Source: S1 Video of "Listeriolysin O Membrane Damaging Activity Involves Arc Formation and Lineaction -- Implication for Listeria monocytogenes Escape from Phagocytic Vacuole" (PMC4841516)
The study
The authors use high-speed atomic force microscopy (HS-AFM) on artificial lipid membranes, and optical microscopy on giant vesicles, to ask how listeriolysin-O, a toxin of Listeria monocytogenes, acts on membranes at different cholesterol contents and pH.

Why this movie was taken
It documents the preparation of the membrane sample on which the toxin is later studied. There are no cells, and the caption mentions no toxin. Large unilamellar vesicles, made of DOPC and cholesterol in this study, are applied to freshly cleaved mica; the exact lipid ratio for this movie is not stated. There is one panel and no fluorescent marker: colour shows surface height, dark being low and bright being high, with a full colour scale of 5 nm. The image is 600 nm wide (200 pixels, about 3 nm per pixel). One image was acquired per second; the file has 1000 frames but only about 499 distinct ones, so many are repeats. No clock is printed.

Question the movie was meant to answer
What happens at the mica surface over time when lipid vesicles are supplied, and how does the surface height and coverage change?

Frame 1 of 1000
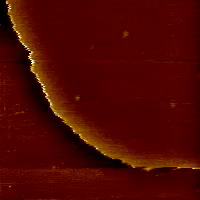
The system is a cell-free membrane assembling on mica: DOPC and cholesterol, supplied as large unilamellar vesicles. In other work, such vesicles adsorb to this hydrophilic surface, flatten and rupture, and their lipids spread as a single fluid bilayer about 4-5 nm thick, floating on a thin water film (DOPC on mica: PMC3588056). Exposed bilayer edges cost energy because hydrocarbon chains must be shielded there, so patches tend to round up, fuse with new vesicles and close gaps. Cholesterol orders and thickens the bilayer, and listeriolysin-O needs it to bind, but no toxin is mentioned here. The movie asks how lipid comes to cover the mica.

Deposition has already begun. One large patch, probably a single bilayer, occupies most of the field. Its border is broadly convex, with one small notch on the left flank, which fits a fluid sheet shaped mostly by line tension. The side inside the curve steps up at the border, so the area outside is probably still bare mica; scan-line levelling likely makes the two surfaces look equally high away from the edge, so thickness cannot be read directly. The patch spans more than 500 nm, more than one 100-nm vesicle could supply, so several vesicles or a larger one probably contributed. The few small bumps on it may be adsorbed lipid particles. Whether the edge is advancing cannot yet be judged.

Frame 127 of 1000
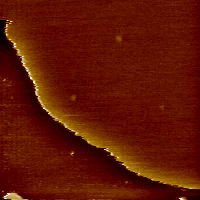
New lipid reaches the mica as separate pieces, and the large patch gains most by absorbing one, not by steady spreading. In the first 15 s or so (each image stored twice) its lower edge actually draws back by up to about 30-35 nm and a notch on its left flank then fills, so line tension is probably redistributing fluid lipid, partly out of view. Meanwhile an island grows to nearly 100 nm across. Within one image a patch about 200 nm wide takes its place, probably because the island joined lipid beyond the field.

This second patch stays separate for roughly 20 s. One image later it is gone, and the main patch carries a broad new lobe with a steep notch along its facing edge. Two images after that the edge is smooth and lies about 30-50 nm farther out. First contact falls between images, but the notched lobe makes fusion very likely, and rounding takes only about 2 s.

The main edge develops a sharp corner during its early retreat and keeps it for about 30 s, perhaps pinned on mica, before it softens after the merger. The left flank gives up about 10 nm as the joined sheet relaxes. New raised lipid enters at the far side.

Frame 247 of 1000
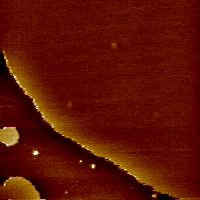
Lipid now gathers in several places at once: small particles become bilayer islands, and the patches take some of them up. One island on the gap grows over roughly a minute (assuming each image is stored twice) from about 20 nm to nearly 60 nm across. Part of this comes as a step: two neighbouring pieces are replaced by one rounded island about 45 nm wide within one image, so they probably merged. Standing well above its surroundings, it fits a single bilayer on bare mica.

A second island, close to the large patch's left flank, grows to about 35-40 nm and then vanishes within one image. The flank facing it moves out by roughly 10-15 nm over the next couple of images, about the area of the lost island, so fusion is likely although contact was not caught.

The larger lipid patch on the far side extends about 70 nm into the gap, against the drift shown by the bumps. Late in the interval a lipid piece at the field border disappears as that patch broadens, probably by fusion.

Relative to the bumps, the main patch gains about 20-25 nm on its left flank, while its former bend hardly advances. Its edge is therefore straightening, consistent with line tension redistributing fluid lipid alongside new supply.

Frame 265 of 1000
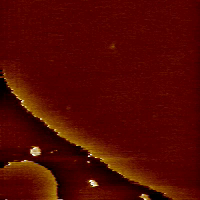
The fluid lipid patches now coalesce, and line tension rounds the joined sheet within a couple of seconds. The roughly 60 nm island joins the far-side patch, briefly forming a two-lobed strip with a shallow waist, which then relaxes into one smooth, broad front. The joined intermediate is again caught for a single image, although part of the strip lies outside the field. The far-side patch ends about 50 nm farther into the gap, gaining more visible area than the island seemed to hold, so unseen lipid probably contributed.

Over the same couple of seconds, the main patch's left flank jumps about 20-30 nm, with a brief kink that smooths out, then stays nearly still. It probably took up lipid beyond the field, but redistribution along its edge is also possible; its opposite flank barely moves.

Meanwhile, a particle between the two patches grows from about 17 to 32 nm without joining either, so another island is probably forming as coverage advances in steps.

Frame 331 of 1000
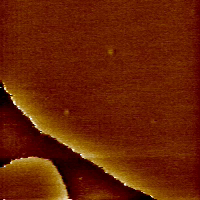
Small islands keep forming on bare mica and disappearing, probably into the larger patches, so the gap narrows piecemeal. The islands seen earlier vanish within about 5 s (each image stored twice), while the main patch's edge advances slightly. The particle thought to be starting a lasting island was therefore short-lived. After a quieter spell, another particle grows from about 20 to 55 nm in roughly 10 s, faster than the previous large island. Its lumpy, elongated stage suggests that lipid pieces joined before line tension rounded it.

That island then vanishes, and the main patch bulges by 10-15 nm only along the flank facing it. The gain roughly matches the island's area, supporting fusion, although contact was not captured. A second, 30 nm island disappears too; its destination is unclear.

Corrected for drift, the far-side patch gains about 25-35 nm overall. The main patch's apparent brightening is probably levelling, not bilayer thickening.

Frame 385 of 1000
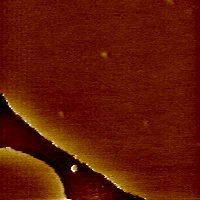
The far-side patch does most of the growing now, while the main patch relaxes its outline. For about 13 s (each image stored twice) the far-side patch keeps a concave shoulder, which costs extra edge length. That shoulder then fills within about 5 s, as a raised lipid piece appears beside it at the field border. In the next 5 s the piece disappears and the front becomes one smooth arc, gaining about 50 nm overall at the shoulder but almost nothing at its former corner. Fusion followed by line-tension rounding is likely, with contact perhaps outside the view.

Relative to the bumps, the main patch gains little, and its recent bulge recedes by roughly 10 nm, supporting redistribution of fluid lipid along the edge.

In the gap, a particle becomes a rounded island about 20 nm across. It briefly seems to touch the main edge by a thin extension, possibly motion during scanning, yet ends separate, so near-contact does not guarantee fusion.

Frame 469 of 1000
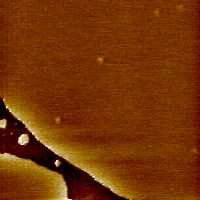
The islands now act as temporary lipid stores: each grows on bare mica, and two are taken up by the far-side patch with the joined shape caught. The island that had nearly touched the main patch grows from about 20 to 50 nm in roughly 20 s (each image stored twice). Within one image it is gone, and the far-side patch carries a blunt projection there, leaving its facing flank about 15 nm farther out, so fusion is very likely.

Two neighbouring particles are meanwhile replaced by one irregular island, probably by merging. It stays small for about 4 s, then enlarges to about 45 nm within a second and lengthens until it reaches the far-side patch. One image later only a pointed horn on that patch remains, which line tension rounds into a blunt shoulder over the next few seconds. The particle left beyond it may be a detached tip or new lipid.

Corrected for drift, the far-side patch gains about 20-35 nm at its shoulder and flank, roughly the area of the lost islands, and almost nothing elsewhere. The main edge does not gain: its upper flank recedes by roughly 10 nm, mostly in about a second, just as several nearby particles enlarge. Lipid may have moved along the edge or onto the mica; the movie cannot tell which. Farther up the gap, another island has grown to about 35 nm, so supply continues.

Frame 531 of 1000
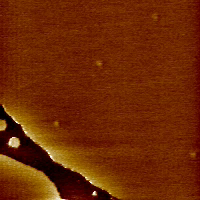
Lipid is now mostly redistributed, with only local gains in coverage. Over about 25 s (each image stored twice), the island between the patches grows from about 20 to 28 nm. It comes very close to the far-side patch without visibly joining it, then lies nearer the main edge. Within one image it disappears and the main patch's facing flank bulges by roughly 10 nm, so fusion there is likely, though contact was not seen.

Farther up the gap, the other island drops abruptly from about 35 to 28 nm from one image to the next, while no edge visibly gains. It may have lost lipid or been replaced; which is not shown. It is still there after the bulge forms, so it did not feed that bulge. In the last couple of seconds a small particle beside it grows to about 20-25 nm, and the two are then replaced by one 36 nm island lying between them, probably by merging.

Corrected for drift, the far-side shoulder gradually recedes by 20-30 nm while its upper flank gains slightly. Part of the gain in the last note was therefore temporary: line tension is probably spreading that lipid along the edge, partly out of view.

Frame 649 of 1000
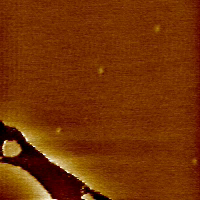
Islands keep collecting lipid in the gap, while the far-side patch draws back. Over about 60 s (each image stored twice), the main island grows from about 36 to 58 nm, mostly by capture. Early on, a tiny particle beside it is replaced by a pointed tip on its rim, which then rounds off. Later a flat piece appears at the field border next to it and enlarges for about 2 s. One image later the piece and the island are replaced by one broader island, so the largest step is probably a merger.

The island at the field border also enlarges, then vanishes within one image as the main patch's facing flank bulges by roughly 20-25 nm; fusion is likely. Elsewhere the main edge straightens with little net gain.

Another island, reaching about 30 nm, is seen for one image attached to the far-side patch, then is gone, so it has probably been absorbed. A small particle appears near the same spot about 2 s later. Yet that patch's shoulder recedes by 20-25 nm after drift correction, so lipid probably moves along its edge out of view, or leaves.

One bump shifts about 15 nm relative to the others, so the bumps are not all fixed drift markers.

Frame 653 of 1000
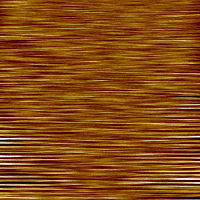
The membrane's state cannot be read here, so this interval gives no evidence that the gap closed or that the bilayer was lost. About 2 s after the last note (each image stored twice), both patches, the roughly 58 nm island, the bare mica between them and all the bumps are replaced together by line-by-line streaks across the whole field. Lipid fusion or spreading would change outlines locally, as in the earlier steps, and would leave at least some bumps or edges recognisable. The probe has therefore most likely stopped tracking the surface, perhaps because it was withdrawn, the liquid was disturbed or something stuck to the tip; the frame cannot tell which.

The lipid may keep rearranging, and vesicles may keep arriving, while it goes unseen. When imaging returns, the same bumps and edges would need to be found again before any difference in coverage is read as growth, because the field may have shifted.

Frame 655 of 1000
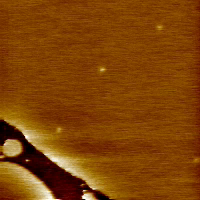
The bilayer has come through the interruption essentially intact, so the streaks came from the probe losing the surface, not from the lipid. One stored image later (about 1 s, each image stored twice), both patches, the bare mica between them and a matching set of four bumps are back. The island is still round and separate at about 55-60 nm across, close to its last measured size, so no large fusion or loss is evident. The main patch's recent bulge, however, now stands roughly 10 nm lower, so line tension probably kept spreading that lipid along the edge during the blind interval.

The island now lies within roughly 15 nm of the far-side patch and 20-25 nm of the main edge. Its survival there supports the idea that closeness alone does not trigger fusion: bilayer edges probably have to meet.

Raised lipid also lies beside the island at the field border, and farther along the gap another piece sits against or very near the main edge. Both could feed later growth, but whether either arrived during the blind interval is unknown. The bright rims along the gap are probably levelling, not thicker bilayer.

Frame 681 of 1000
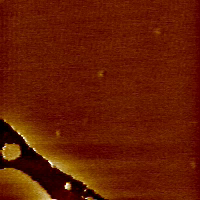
New lipid is still reaching the bare mica, while the established patches mostly reshape without clear net spreading. For about 8 s (each image stored twice) the gap gains no lasting particle. One then appears between the two patches and enlarges from about 12 to 20 nm within roughly 2 s. It looks taller than the flat island, so it may be a small vesicle or lipid clump not yet flattened, although levelling and tip response could exaggerate its height.

The large island keeps nearly the same size and moves with the bumps, so it has neither fused nor taken up measurable lipid. The raised lipid at the field border beside it mostly disappears without visible island growth.

Corrected for drift, the far-side patch withdraws by roughly 10 nm opposite the island but barely changes along its flank. Parts of the main edge also recede slightly as it straightens. Both probably reflect line tension moving fluid lipid along the edges, partly out of view. The overall darkening is probably levelling after the interruption, not membrane thinning.

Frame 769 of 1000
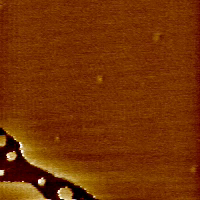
The main patch absorbs the long-lived island, and the joined state stays in view long enough to follow. Over about 15 s (each image stored twice) the island enlarges to at least 65 nm, running past the field border and close to the main edge. A few seconds later, within one image, a broad lipid bridge about 50-60 nm wide at its neck links the two. After about 4 s it pulls back from the border as a blunt tongue with a sharp notch. The tongue hardly changes for about 5 s, then shortens to a rounded shoulder in another 3-5 s. Line tension probably drives this, but the relaxation is slower than in the earlier merger, perhaps because of pinning or friction on mica. Whether the bridge broke from lipid beyond the border is unseen.

Corrected for drift, the main edge gains about 20-25 nm at the shoulder, while the far-side patch recedes 10-25 nm near the border. Farther along, three particles are replaced by one island within one image, probably by merging, and it then grows to 40-45 nm. A new 30 nm island appears on mica the tongue vacated, so coverage there remains reversible.

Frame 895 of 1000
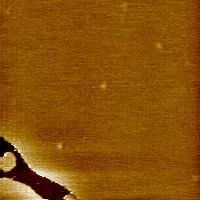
Lipid coverage advances in a quick burst of merging, then nearly stalls. Within about 5 s (each image stored twice), the young 30 nm island and the piece at the field border are replaced by one island about 55 nm across. A notch in its rim suggests two fluid sheets not yet fully rounded together. A second border piece grows just beyond, then vanishes within one image as the far-side patch rises there by about 30 nm in a stepped shoulder, so fusion is likely. The shoulder smooths but its gain is kept, unlike some earlier ones.

Farther along, a small particle takes on a point toward the far-side patch and is gone one image later, as that patch's flank swells opposite it, so it probably joined there. Its neighbour widens from 45 to about 60 nm a few seconds later, after specks appear on its other side; the source of that lipid is not clear.

For the next 40 s no lasting island appears. Corrected for drift, the main edge gains about 10-15 nm locally, notably beside the widened island, now separated from it by a very thin gap. The border island finally shifts about 15 nm toward the far-side patch without fusing, so it is probably mobile on its water film.

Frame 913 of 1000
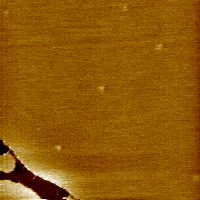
The supported membrane is nearly at a standstill over about 9 s (each image stored twice). No new lasting island appears in the gap, and the specks on bare mica do not persist from one sampled image to the next. Once the slow shift of the bumps is allowed for, the main edge changes by only a few nanometres, too little to call growth. The far-side patch also shows no clear advance.

The border island keeps its size and its roughly 20 nm distance from the far-side patch, so its earlier move has stopped. Its separation from the main edge narrows slightly, probably to under 10 nm. The strip there now reads at intermediate height, which could mean lipid starting to bridge, but more likely the tip no longer reaches the mica in so narrow a slit. The island's rounded outline shows no merged neck, so two closed bilayer edges apparently persist, again suggesting that fusion waits for actual edge contact.

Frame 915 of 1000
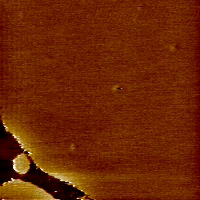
The lipid patches hold their arrangement over about 1 s (each image stored twice), and the apparent leap of the membrane is a shift of the viewed area. All four bumps, the main edge and the island move together by about 40 nm, far faster than the slow drift before, so the scan was probably repositioned. Once this is allowed for, neither large patch clearly gains area.

The shift reveals the rest of the island. It is a closed, slightly oval sheet about 50 by 60 nm, with bare mica behind it, so it is not the tip of a larger patch hidden beyond the border, as could not be excluded before. The slit toward the main edge still reads low in places, which favours two separate bilayer edges over a bridge.

The tiny low spot beside the central bump is more likely the probe losing contact behind it than a pore, and the general darkening is probably levelling, not thinning.

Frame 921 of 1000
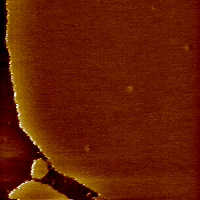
The border island is mobile but still unfused, so the patches rearrange without a clear rise in coverage. Within about 2 s (each image stored twice) it moves roughly 15 nm relative to the bumps, along the main edge and toward the far-side patch, leaving only about 5-8 nm there. On the way it briefly stretches, and its tip seems to meet the main edge. It then separates, rounds up and keeps its size, about 50 by 60 nm. This may have been a transient lipid bridge, but motion during line-by-line scanning could mimic one; apparent contact therefore does not ensure fusion.

The bumps and membrane edges then jump together by about 40 nm, again probably repositioning. This exposes a long flank of the main patch, with a blunt corner that may be pinned, and a tapered end of the far-side patch. Low ground, probably bare mica, borders both, so the lipid is less continuous than the earlier view suggested. Neither patch clearly advances.

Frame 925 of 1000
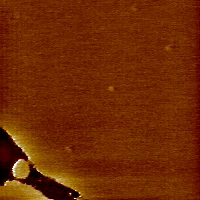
The supported membrane holds its arrangement over about 2 s (each image stored twice). The bumps, the main edge, the island and the far-side patch all move together by about 55 nm, so the scan area was again probably repositioned. The shift seems to have begun during a scan: for one image the bumps and the main edge are displaced only in the top part of the field. That briefly makes the main patch seem to close over mica there. The long flank then leaves the view, so the smaller visible mica area is not lipid spreading.

After correction, the island has stopped sliding. It stays about 50 by 60 nm and 5-8 nm from the far-side patch, and a narrow slit still separates it from the main edge, again suggesting closed bilayer edges that have not joined. Neither large patch clearly advances. The main patch's blunt corner stays put until it reaches the border, compatible with pinning. Tiny raised pieces, probably lipid, remain at the gap's far end.

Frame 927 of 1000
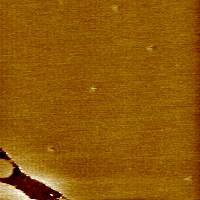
The supported membrane keeps its arrangement over about 1 s (each image stored twice), and the shrinking gap is not lipid closing over mica. All four bumps, the main edge, the island and the far-side patch move together by about 55 nm, so the scan area was probably repositioned again. This carries half the island and most of the mica behind it out of view.

After correction, neither large patch clearly advances, and the tiny raised pieces at the gap's far end stay in place, so they are probably held on the mica or at the main edge. The visible half of the island keeps its curved rim and has slid by no more than a few nanometres. Its upper corner nearly meets the main edge across ground of intermediate height, but low mica remains on both sides and no broad neck forms, so fusion is not shown.

The raised particle near the far border lies on newly exposed membrane, so it need not be a new arrival. The general brightening is probably levelling, not thickening.

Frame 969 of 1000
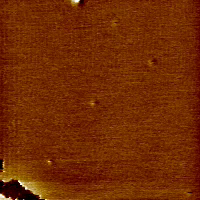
The main patch finally absorbs the border island, a step in which line tension closes the slit but reopens mica elsewhere. For about 17 s (each image stored twice), the slit persists, at times pinched to intermediate height, while the main edge hardly moves, supporting two closed edges rather than a lasting bridge. Within one image the slit is then gone and continuous lipid occupies its place, so fusion is very likely, though the first contact was not captured.

Over the next 3 s the joined lobe pulls toward the main patch. Mica between it and the far-side patch widens from under 10 nm to about 35-40 nm at the border, while the pocket above narrows by about 15-20 nm. Much of the island's lipid has thus moved into the join or out of view. Corrected for another shared shift of about 40 nm, the rest of the main edge and the far-side patch stay put.

The tall object on the main patch entered with that shift, so its arrival was not observed; it may be an unruptured vesicle or lipid aggregate.

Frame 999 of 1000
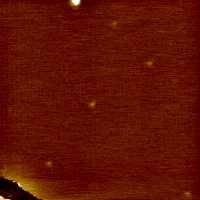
The main patch finishes absorbing the former island: line tension pulls the joined lobe into a smooth edge, and the sheet then rests. The small mica pocket above the lobe disappears within about 2 s (each image stored twice). One image is then lost to line-by-line streaks, as in the earlier interruption, because the probe briefly loses the surface; the same bumps and edge return in the next. Over about 8 s in all, the lobe's tip draws back by roughly 15-20 nm after drift correction, widening the gap to the far-side patch to about 55 nm at the border. Filling a hollow while losing a protrusion shortens the exposed edge, so this looks like redistribution of fluid lipid, partly out of view, not new supply. For the remaining 7 s or so, neither edge clearly moves.

The low spots beside the bumps vanish while the bumps stay, supporting lost probe contact rather than pores. The tall object on the membrane also stays in place without visibly flattening.

The recording thus ends with mica still exposed. Coverage advanced by islands growing and merging, with reversals, and the final view looks nearly full partly because the scan was repositioned.

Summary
DOPC/cholesterol vesicles deliver lipid to mica, where it forms fluid bilayer patches. Exposed patch edges cost energy, so line tension rounds them and removes notches after fusion. Times are approximate, counting one second per distinct image.

At the start one large patch already borders mostly bare mica. Its lower edge first draws back by about 30-35 nm. A second patch about 200 nm wide appears at about 21 s and joins the main patch at about 43 s, moving the facing edge out by 30-50 nm within 2 s. Another patch enters from the far side at about 55 s. An island joins it at about 125 s through a brief two-lobed shape. Most net spreading comes in the first 190 s: the far-side patch occupies former mica, and the main patch's left flank gains roughly 40 nm where it stays in view, about half of it at 125 s. Growth then becomes piecemeal and partly reversible. Islands collect lipid, usually vanish into a patch within one image, and the joined edge often draws back. Two later mergers with the main patch stand out, at about 361-376 s and 481-490 s. The probe loses the surface briefly at about 326 and 487 s. From about 457 s scan shifts hide much of the gap, which is still open at 499 s.

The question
The movie answers this partly. Supplied lipid covers mica in steps, through islands that grow and join larger sheets, rather than by steady edge advance. Frame 1 against frame 385 shows the clearest coverage gain. Frames 85-91 show a whole patch joining, frames 247-265, 429-457 and 721-753 show islands joining, and 961-973 show a late merger. Frame 655 confirms that the membrane survived the first lost scan.

Covered mica becomes higher by one step, consistent with a single bilayer, but levelling and the 5 nm scale prevent a thickness measurement. First adsorption, vesicle rupture and complete coverage are not shown. The nearly full final view is partly a scan shift, so raw bright area overstates growth.

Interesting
1. Patches resist fusing when very close. One island lay under about 10 nm from an edge for more than 20 s, and its rim seemed to touch briefly without joining. Hydration repulsion or capped edges may impose a barrier; in block-copolymer membranes, patches stay apart across a stable gap that was ascribed to hydration repulsion, while lipid patches merge more readily (PMC9097520). I am fairly sure of the delay, less of the cause, since the tip blurs narrow slits. Test: measure waiting times while varying calcium, cholesterol and tip force.

2. Joined edges relax at different speeds: about 2 s near 43 s and 125 s, but about 10-15 s in the two later mergers, one of which held a blunt tongue almost unchanged for 5 s before it collapsed. Pinning or friction on mica may oppose line tension. I am moderately sure, as shapes extended out of view. Test: larger fields, and different cholesterol contents or supports.

3. Some bumps on the sheet seem fixed while at least one moved about 15 nm, and a tall object did not flatten. They may be trapped lipid, mica defects or an unruptured vesicle. Their identity is a guess. Test: image the bare mica beforehand, label lipid and vesicle contents, then probe the objects by force.

